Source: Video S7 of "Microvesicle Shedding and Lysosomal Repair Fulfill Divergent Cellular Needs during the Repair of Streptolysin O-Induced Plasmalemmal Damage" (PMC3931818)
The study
The authors expose cultured human cells to streptolysin O (SLO), a bacterial toxin that forms pores in the plasma membrane, and film living cells to study how they respond to membrane damage.

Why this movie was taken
It follows SH-SY5Y human neuroblastoma cells, which spread on glass with multiple attached protrusions, during SLO treatment. Cells were transfected with annexin A1-YFP (yellow), a calcium-sensitive protein: it is cytoplasmic at resting calcium and binds membranes when intracellular calcium rises, so its location reports calcium entry. Standard conditions in the paper: 100 ng/ml SLO pre-activated with DTT, buffer with 2.5 mM calcium, 25°C, laser scanning confocal microscope, 63x oil lens. Single panel, one channel. The movie spans 258 s, about 6.2 s per frame by the Methods (many file frames are repeats); time from SLO addition to the first frame is not stated. No clock or scale bar is visible in the supplied frames.

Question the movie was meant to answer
After SLO exposure, where does annexin A1 go over time in the cell body and its protrusions, and what happens to the cell's shape?

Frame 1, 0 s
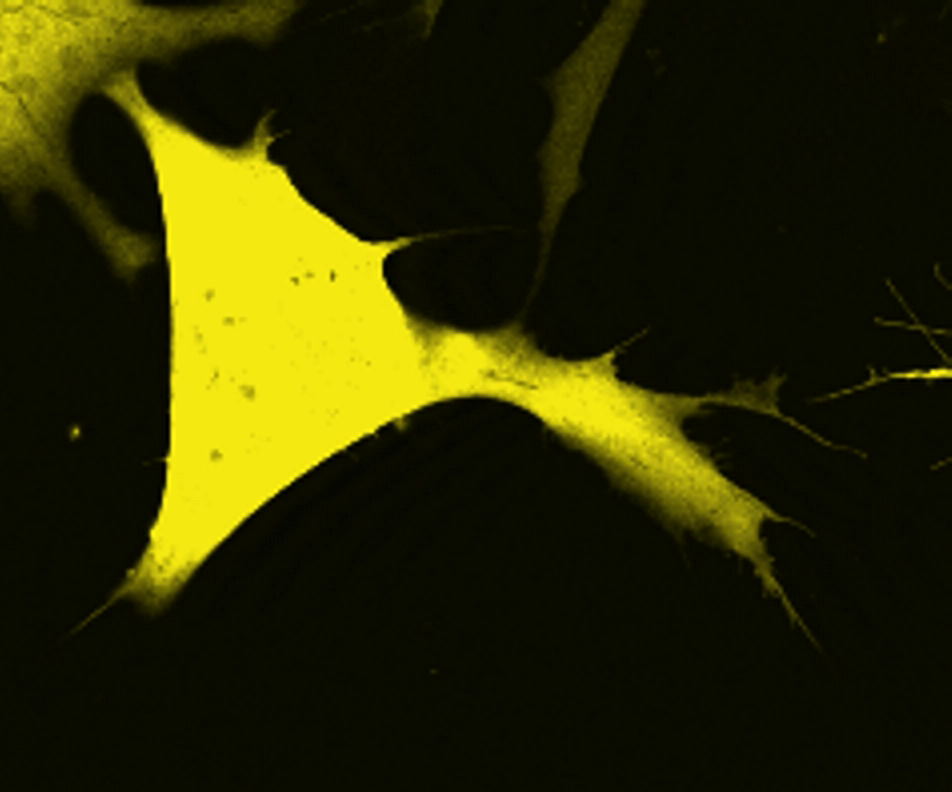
The SH-SY5Y cell at the centre is spread on the glass and still intact enough to keep its cytosolic calcium low: annexin A1 fills the cell body and its broad process smoothly, with no bright rim along the plasma membrane. The edges bow inward between anchored corners, the shape expected when a contractile actin cortex pulls against adhesions. Fine filopodia or retraction fibres extend from the corners and from the tip of the process. Small dark spots in the cell body are probably vesicles or other organelles that exclude the cytosolic protein. The process looks dimmer, probably because it is thinner; the cell body is saturated, so a nuclear boundary or modest local enrichment could be hidden. Neighbouring cells carry less reporter, but theirs is diffuse too, except in bright, branched fibres beyond the tip of the process, which may already be membrane-labelled.

Normally, pumps and an intact membrane hold cytosolic calcium roughly ten-thousand-fold below the 2.5 mM outside. SLO binds membrane cholesterol and assembles into large pores that let calcium in. Annexin A1 then binds acidic phospholipids, and in other cells this accompanies sealing off or shedding of damaged membrane. It needs fairly high calcium, so a small leak could go unreported here. The test is whether cell body and process, which share cytoplasm, respond together or separately, and whether the cell keeps its shape.

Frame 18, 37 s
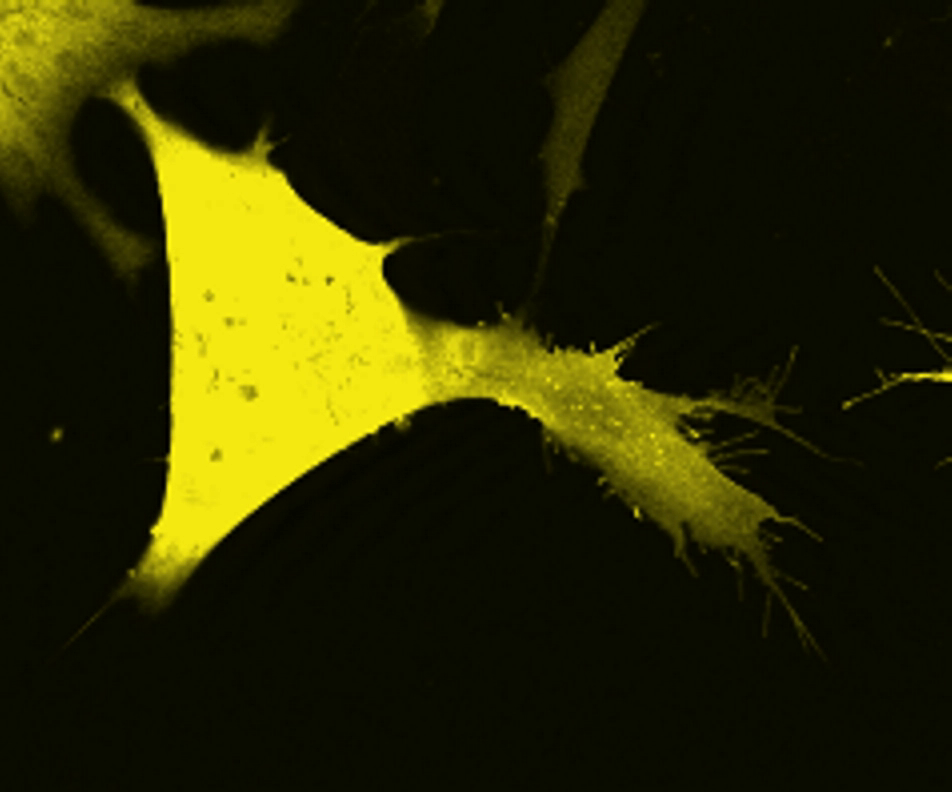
Calcium has now risen high enough in the process to recruit annexin A1 to membranes, while the cell body shows no rim and only slight dimming beside the process. Little changed for about 24 s, apart from brightening at the base of the side branch. By 30 s the cytoplasm had dimmed by roughly a fifth along the whole process beyond the neck, and by 37 s annexin A1 marked the edges, filopodia and scattered puncta, with depletion now reaching the neck. Calcium therefore seems to enter throughout the process and then spread inward, rather than starting at its tip. A thin process has much membrane per volume, so a few pores probably overwhelm its pumps; the larger body dilutes and buffers the calcium, though saturation could hide a modest response. Leakage through pores may add to the dimming but cannot explain the new membrane label.

Organelles begin to show as darker specks in the body next to the process, the first sign that its reporter is being drawn away or lost there. The outline holds, so the many "new" filopodia are probably existing ones now coated. A neighbour's thin process also gains a few puncta.

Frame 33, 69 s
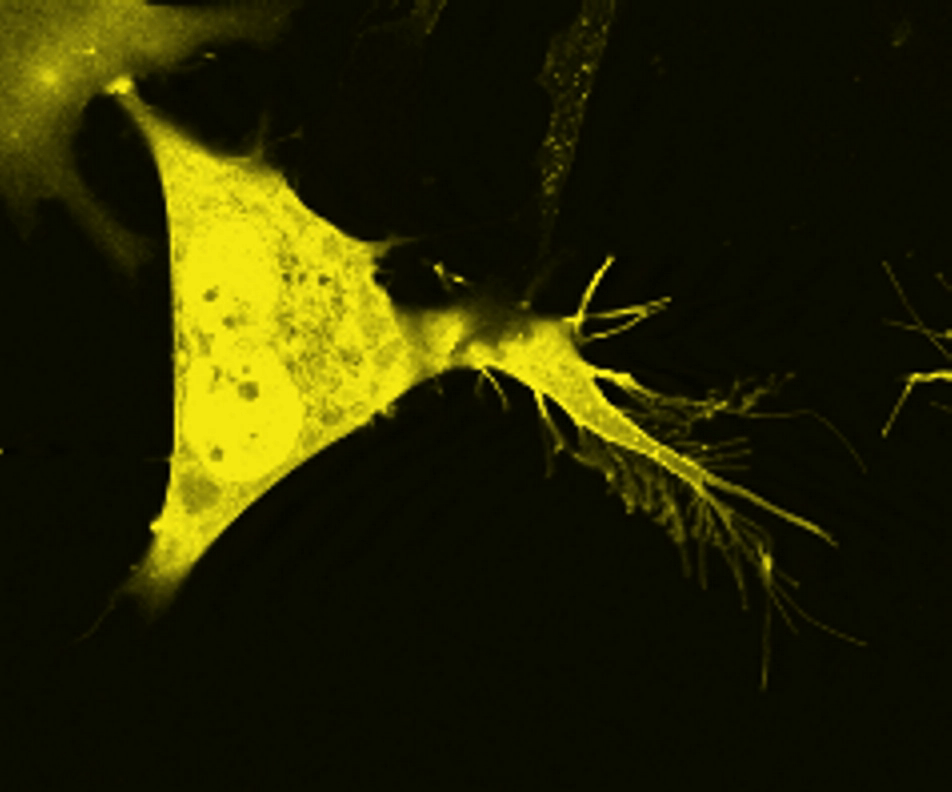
The damaged process now retracts its sides as annexin A1 coats its membrane. From about 50 s it narrows sharply, leaving labelled fibres where its edges had been, probably because calcium-driven actomyosin contraction or loss of cortical support pulls the cytoplasm away from adhesions that still hold. Its edges and fibres brighten, so more annexin A1 is binding there, although narrowing also concentrates membrane. The neck, depleted at 37 s, refills with diffuse reporter by 43 s, and the refilling reaches the middle of the process by 69 s as its puncta fade. Calcium may have fallen there enough to release annexin A1, or reporter may be arriving from the body and being concentrated by contraction; both could act. The neck then becomes pinched and unevenly lit; whether this separates process from body is not yet clear. As its margin retreats, labelled filopodia are left beside it as isolated hooks, possibly shed membrane.

The cell body keeps its shape and gains no continuous bright rim, but its cytoplasm dims from the process side backward, exposing organelles and bright, rounded, probably nuclear regions. Annexin A1 may be diffusing toward binding sites in the process, with leakage or local binding also possible. The nuclear pool would drain more slowly. A coated spot also appears by 69 s where the body's far corner touches the large neighbour.

The neighbour's thin process turns from diffuse to punctate by 43 s, confirming an independent response to the toxin.

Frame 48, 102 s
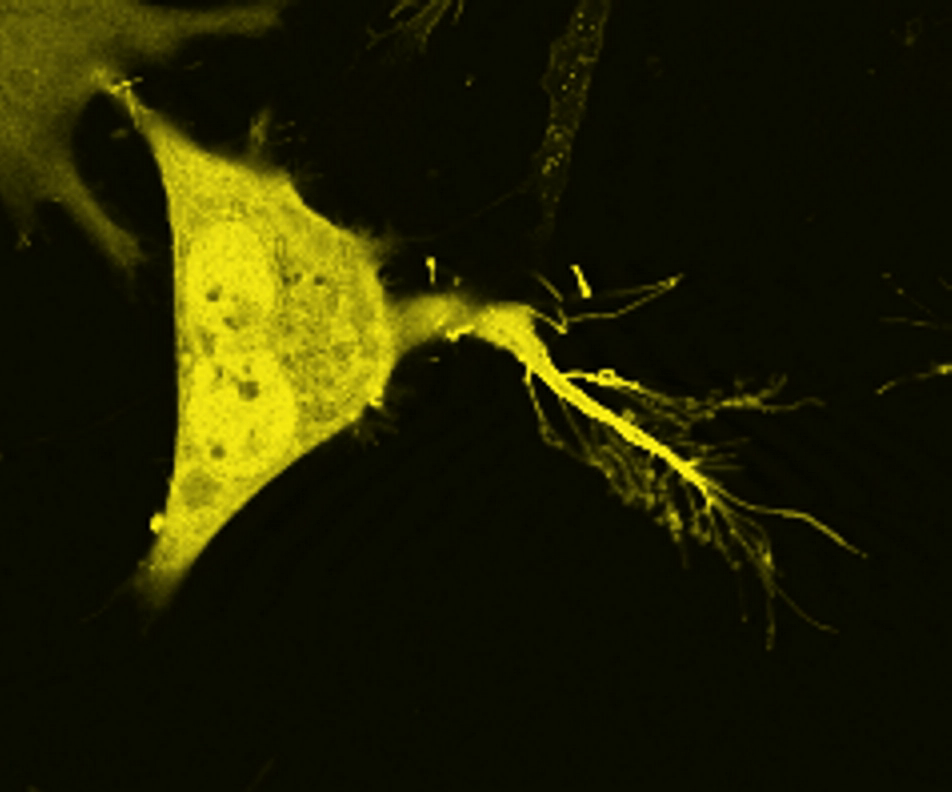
The process has collapsed into a narrow cord densely coated with annexin A1, and the cell body shows its first brief calcium response of its own. At 76 s annexin A1 gathers in the narrow corner tethered to the large neighbour, and in the opposite narrow end, while the cytoplasm just behind that corner loses about a quarter of its signal; it recovers most of this by 82 s. Bleaching does not reverse, and a focus shift would not readily dim one patch, so a local calcium rise that was pumped out or sealed off is the likeliest cause. The corner lies far from the process, which favours pores in the body's own membrane. Elsewhere the body keeps its reporter mostly diffuse, so lasting high calcium is still confined to the process.

The cord thins steadily as its cytoplasm draws away from fibres that remain anchored and become beaded. A small ring on one fibre is probably a coated bleb or vesicle. Beside the outer neck, a labelled filopodium curls by 87 s and appears as an isolated rod by 91 s, suggesting membrane shedding, though its link could lie out of focus.

The neck becomes slender, with dimmer, diffuse cytoplasm on the body side and labelled membrane beyond. Continuity remains, so sealing is unproven. The body rounds outward at this junction and gains small blebs and bright edge spots, hinting at local damage. The nuclear regions stand out as the cytoplasm dims, then dim too, consistent with delayed nuclear export, although bleaching may contribute since the diffuse neighbour also fades.

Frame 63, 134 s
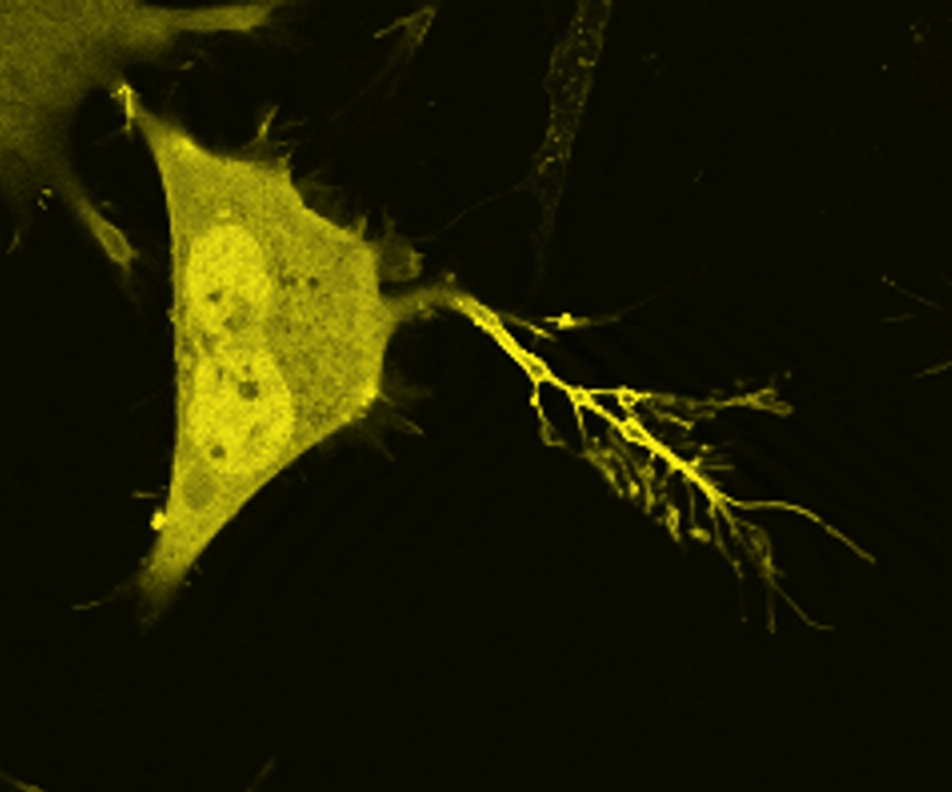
The membrane-bound state of annexin A1 advances toward the cell body along the damaged process, so high calcium is still spreading there but has not visibly crossed its base. At 102 s the outer neck still held bright cytoplasm. It empties and narrows from about 115 s, and by 134 s annexin A1 outlines its edges almost to the bend, while the stub next to the body stays dim and diffuse. This moving boundary weakens my idea of a fixed barrier at the neck. Pumping and buffering by the body may now hold the front, with the narrow stub limiting calcium flow.

The body answers a second calcium rise of its own. At 115 s annexin A1 again gathers in the corner tethered to the large neighbour, and the cytoplasm behind it loses more than a quarter of its signal, then recovers about half of this by 121 s and most by 128 s; the nuclear reporter beside it barely changes. Repetition at the same place suggests a membrane site that leaks and is controlled again.

Farther out, the cord opens into labelled loops around dark interiors, and the fibres swell into beads, consistent with vesiculating membrane that has lost its cytosolic reporter. The isolated rod does not float away: it settles as a star-shaped clump on a fibre beside the bend, so it may still be tethered. A smaller fragment beside the stub disappears, through drift or defocus.

The body's bulge flattens, thin, mostly dim protrusions appear along its edge, and its cytoplasm fades further without a continuous rim. One process of the large neighbour gains labelled edges by 124–134 s while its body remains diffuse, repeating the process-first pattern.

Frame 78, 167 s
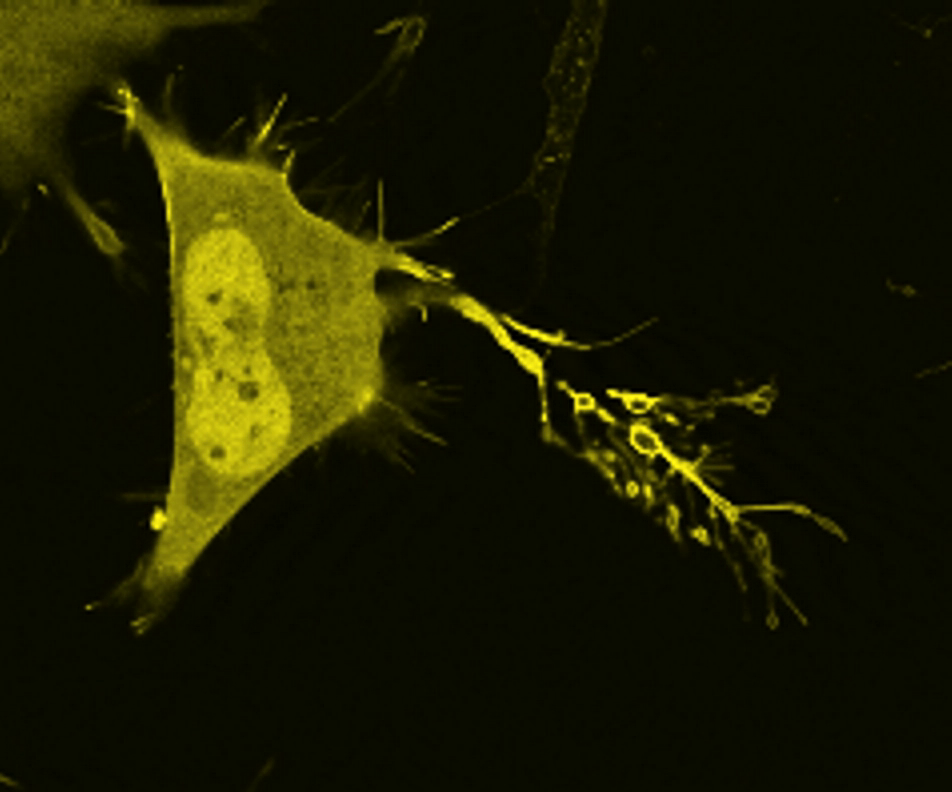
Calcium rises in the cell body for a third time, more widely and with slower recovery than at 76 and 115 s. At 160 s annexin A1 gathers in the corner tethered to the large neighbour and along the adjoining edges, while the cytoplasm behind it loses about a third of its signal; the opposite narrow end dims too. Seven seconds later only part has returned. The nuclear reporter falls by only 2% and the side facing the process hardly changes at 160 s, so neither bleaching nor a simple focus shift explains the dip. The body can still bring calcium down, but its control appears to be weakening. A lower focal plane could help sharpen the filopodia now visible around the body, and the rim is still incomplete, so full translocation is unproven. The nuclear regions keep their reporter and stand out more, as expected if cytosolic annexin A1 binds membrane before the nuclear pool can leave.

The thin, mostly dim protrusion beside the neck becomes strongly labelled from about 147–154 s. The stub itself stays dim, and the strongest response lies far from it, so pores in the body's own membrane are a likelier source than flow through the neck.

Beyond the stub, the cord condenses into a thick labelled trunk, and by 167 s a gap separates it from the distal rings and beads. The process is probably fragmenting into vesicles, though a thin link could be out of focus. The star-shaped clump now lies on a labelled side branch of the trunk. The body itself keeps its shape.

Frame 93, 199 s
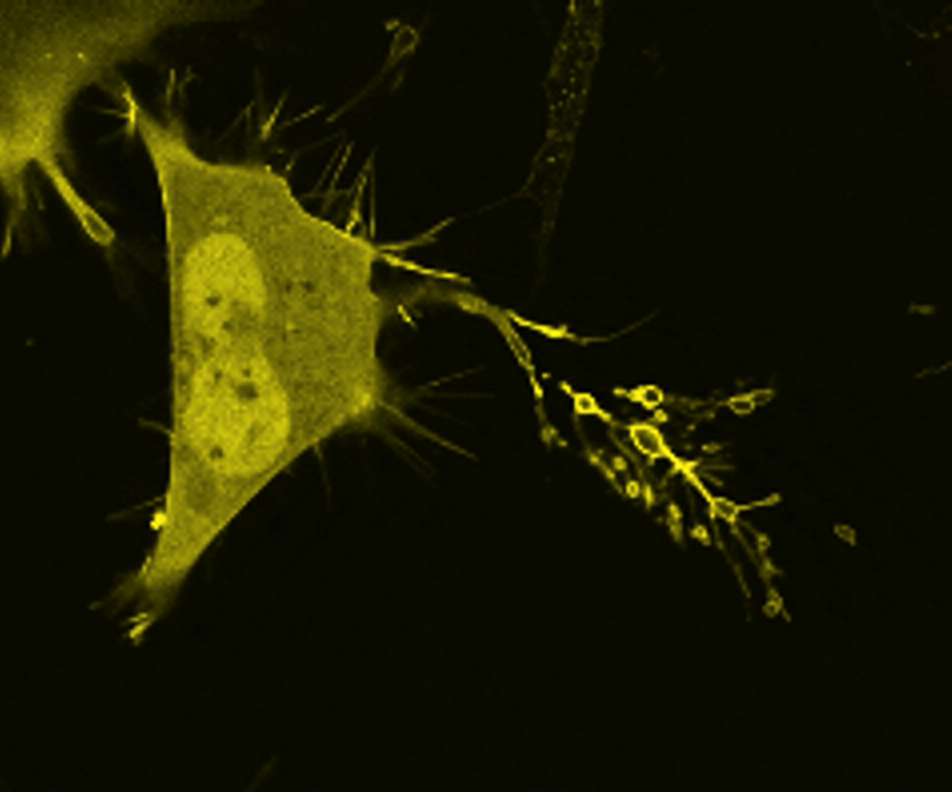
The cell body is now struggling to hold calcium down: annexin A1 responses visit one part of its margin after another and partly reverse. At 173 s reporter gathers again in the corner tethered to the large neighbour, with the opposite narrow end depleted; at 180 s the side facing the lost process dims and the margin above the neck sharpens. By 186 s both regions have partly rebrightened and the edge label softens, then by 199 s the cytoplasm dims again and a thin line returns above the neck. The nuclear signal drifts down slowly throughout, so these swings are not whole-cell focus or bleaching changes. Calcium probably rises locally and falls again through pumping or repair. The body holds its shape, and more of its filopodia are outlined.

The large neighbour's nearby process gains clearly labelled edges from about 180 s; by 199 s annexin A1 also brightens at the adjoining body margin and filopodia, extending the process-first pattern.

In the damaged process, a distal fibre tip detaches by 173 s and rounds into a ring, its remaining branch shortening, which strengthens the case for fragmentation into vesicles. The thick trunk thins into a dimmer tube with labelled edges, perhaps losing membrane or remaining cytoplasm. The stub stays mostly dim, but a bright punctum appears at its edge by 193 s, so its membrane is beginning to respond.

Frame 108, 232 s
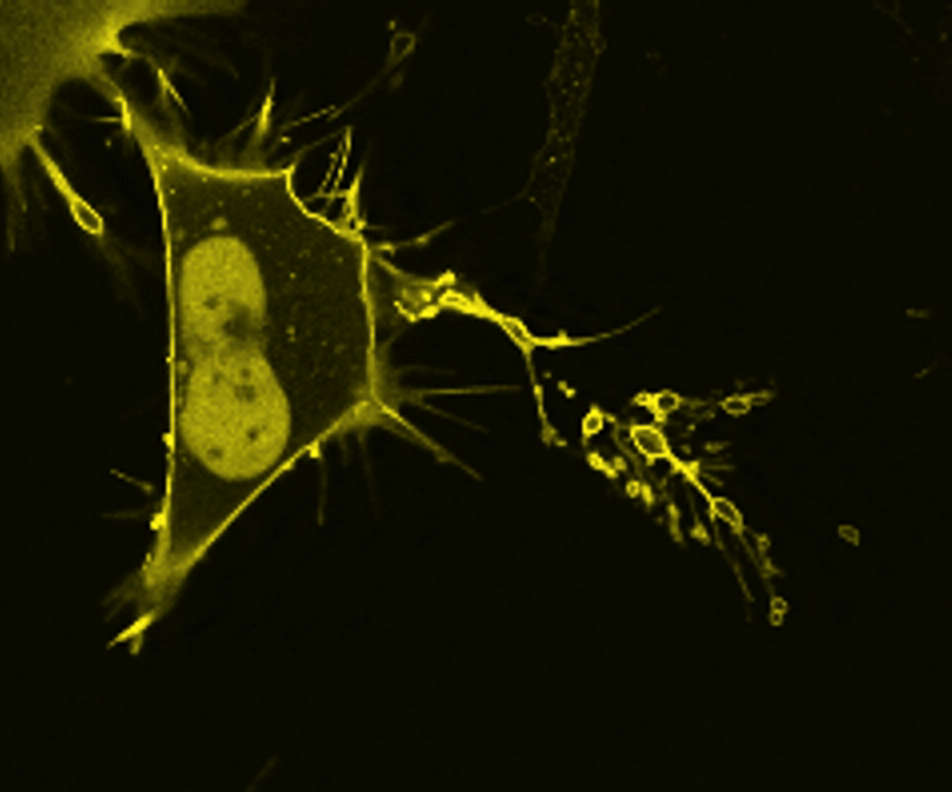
Calcium now overwhelms the cell body: annexin A1 moves from cytosol to plasma membrane within roughly 15 s. At 206 s the reporter is still largely diffuse, with a partial rim above the neck; at 212 s the rim is nearly continuous, and by 219 s it surrounds a cytoplasm at about half its earlier brightness. Unlike the earlier local episodes, this one does not reverse, so pumps and repair have probably lost. At 212 s the narrow end farthest from the neck is the most depleted, having lost over half its signal in one scan, while cytoplasm near the neck has lost about a third. This favours pores in the body's own membrane over calcium spreading from the process, although a narrow end would also empty faster because it has more membrane per volume.

Puncta multiply inside the body by 232 s. They are probably annexin A1 on vesicles; in SLO-treated T cells, annexin A1 platforms were internalised from the plasma membrane, and after a calcium overload some annexin A1 overlapped mitochondria (PMC3158777), so either could contribute. The nuclear regions keep most of their reporter, so gross leakage is an unlikely cause of the cytoplasmic loss.

The stub responds too, gaining many puncta by 206 s, just before the body's switch, and condensing into coated membrane. The body's rim now crosses its base, suggesting separation, though sealing is unproven. The body stays spread, its upper margin bowing slightly inward. The large neighbour's body remains mostly diffuse.

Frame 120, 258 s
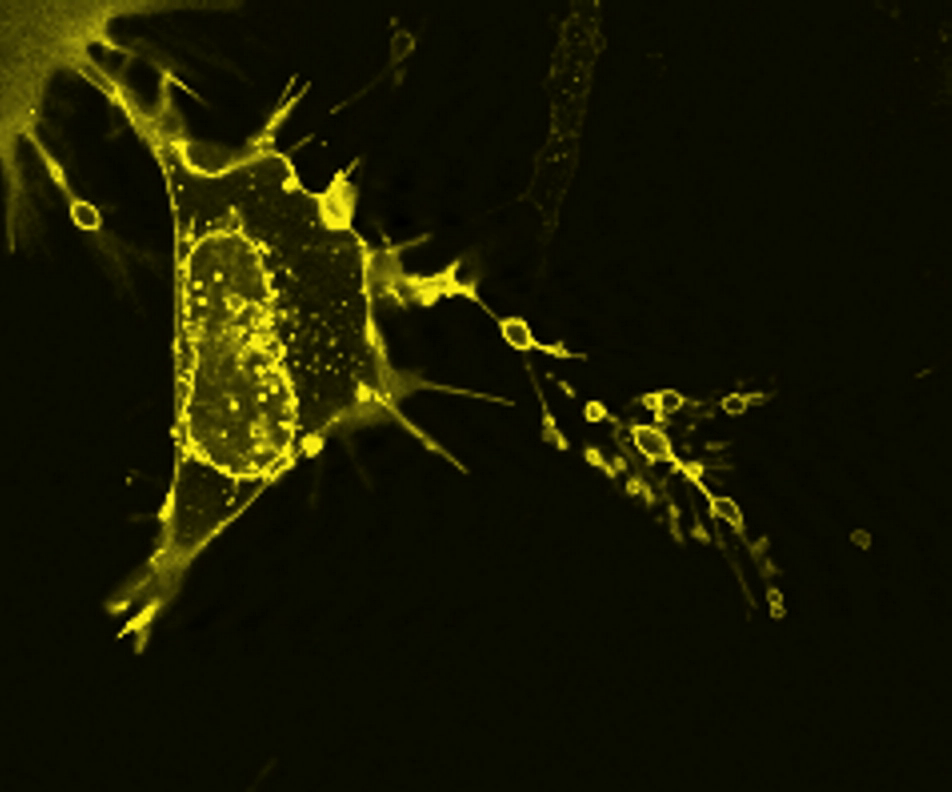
Calcium now probably floods the whole cell body, nucleus included, so its repair appears to be failing. Annexin A1 binds membranes in sequence: first the plasma membrane, then more perinuclear puncta by 241 s, then the nuclear envelope, outlined by 245 s and thickly coated by 254 s. At 245 s one unbroken outline surrounds both bright lobes, so they are probably a single constricted nucleus, though two touching nuclei are possible. The nuclear interior loses about a fifth of its signal as the rim first appears, while the total over the nuclear area stays nearly constant, so the retained nuclear pool is probably binding the envelope from inside, though cytosolic annexin may add to it. Bright spots over the nucleus could be envelope folds or vesicles above or below it. The order fits calcium climbing past the needs of internal membranes, which carry less accessible acidic lipid, or reaching the nucleus late.

The body stays spread but its upper margin is pulled inward, and filopodia near the shoulder above the neck collapse into a coated mass, perhaps blebbing. The process remnant rounds into a ring on a thin thread, its branch shortening, so fragmentation continues. The large neighbour's body stays mostly diffuse, so cells fail independently.

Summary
SLO pores let calcium in, while pumps, buffering and membrane repair oppose it. Annexin A1 reports the balance by leaving cytosol for membrane. At 0 s it is diffuse in the cell body and process. The process cytoplasm dims along its length by 30 s, and by 37 s its membrane is coated; its thin shape probably lets a few pores overwhelm local defences. The neck and middle of the process partly refill at 43–69 s. The process narrows from about 50 s, becomes a coated cord by 102 s, and breaks into rings and beads, with a gap visible by 167 s. The labelled front moves inward to the neck by 134 s. Meanwhile the body answers brief, local calcium rises at 76, 115 and 160 s, mainly at the corner tethered to a neighbour, each followed by at least partial recovery, and further shifting episodes at 173–199 s. At 206–219 s its annexin A1 moves to the plasma membrane and does not return; internal puncta multiply, then the nuclear envelope is coated by 245–254 s. The body survives the loss of its process for a time, but its calcium control finally appears to fail.

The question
Annexin A1 goes first to membranes of the process (30–69 s), briefly and locally to the body's margin (from 76 s), then to the body's whole plasma membrane (nearly continuous by 212 s), then to internal and nuclear membranes (232–258 s). The process retracts, thins and fragments into coated vesicle-like structures (50–199 s); the body stays spread, with modest margin retraction and possible blebbing late on. The movie answers location and shape clearly for this cell. It answers only partly whether the process was sealed off: a stub stays dim and diffuse from 134 s until puncta appear at 193–206 s, but no dye or calcium measurement tests closure. Early body saturation, fading of the reporter and the lack of an untreated control also limit it.

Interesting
First, processes respond before bodies in the central cell and the large neighbour. Geometry could make thin processes vulnerable, or they could bind more toxin. The order is clear; the cause is not. Image a calcium dye with fluorescent SLO, and compare process widths.

Second, the nucleus keeps annexin A1 while the cytoplasm empties, then its envelope becomes coated as its interior dims. Calcium may reach the nucleus late, or the envelope may need more of it. I am fairly sure of the sequence, and the steady nuclear total as the rim appears makes the nuclear pool the likely source. Photobleach or photoactivate nuclear annexin A1, with a nuclear calcium sensor.

Third, the body's cytoplasm dips by a quarter to a third near one corner at 76, 115 and 160 s and partly or largely recovers, before the lasting switch at 206–219 s. The nuclear signal barely follows at 115 and 160 s, so I am fairly sure these are real local responses, less sure whether pumping, sealing or shedding ends them. Record calcium and membrane-impermeant dyes together, and block calcium pumps or repair.

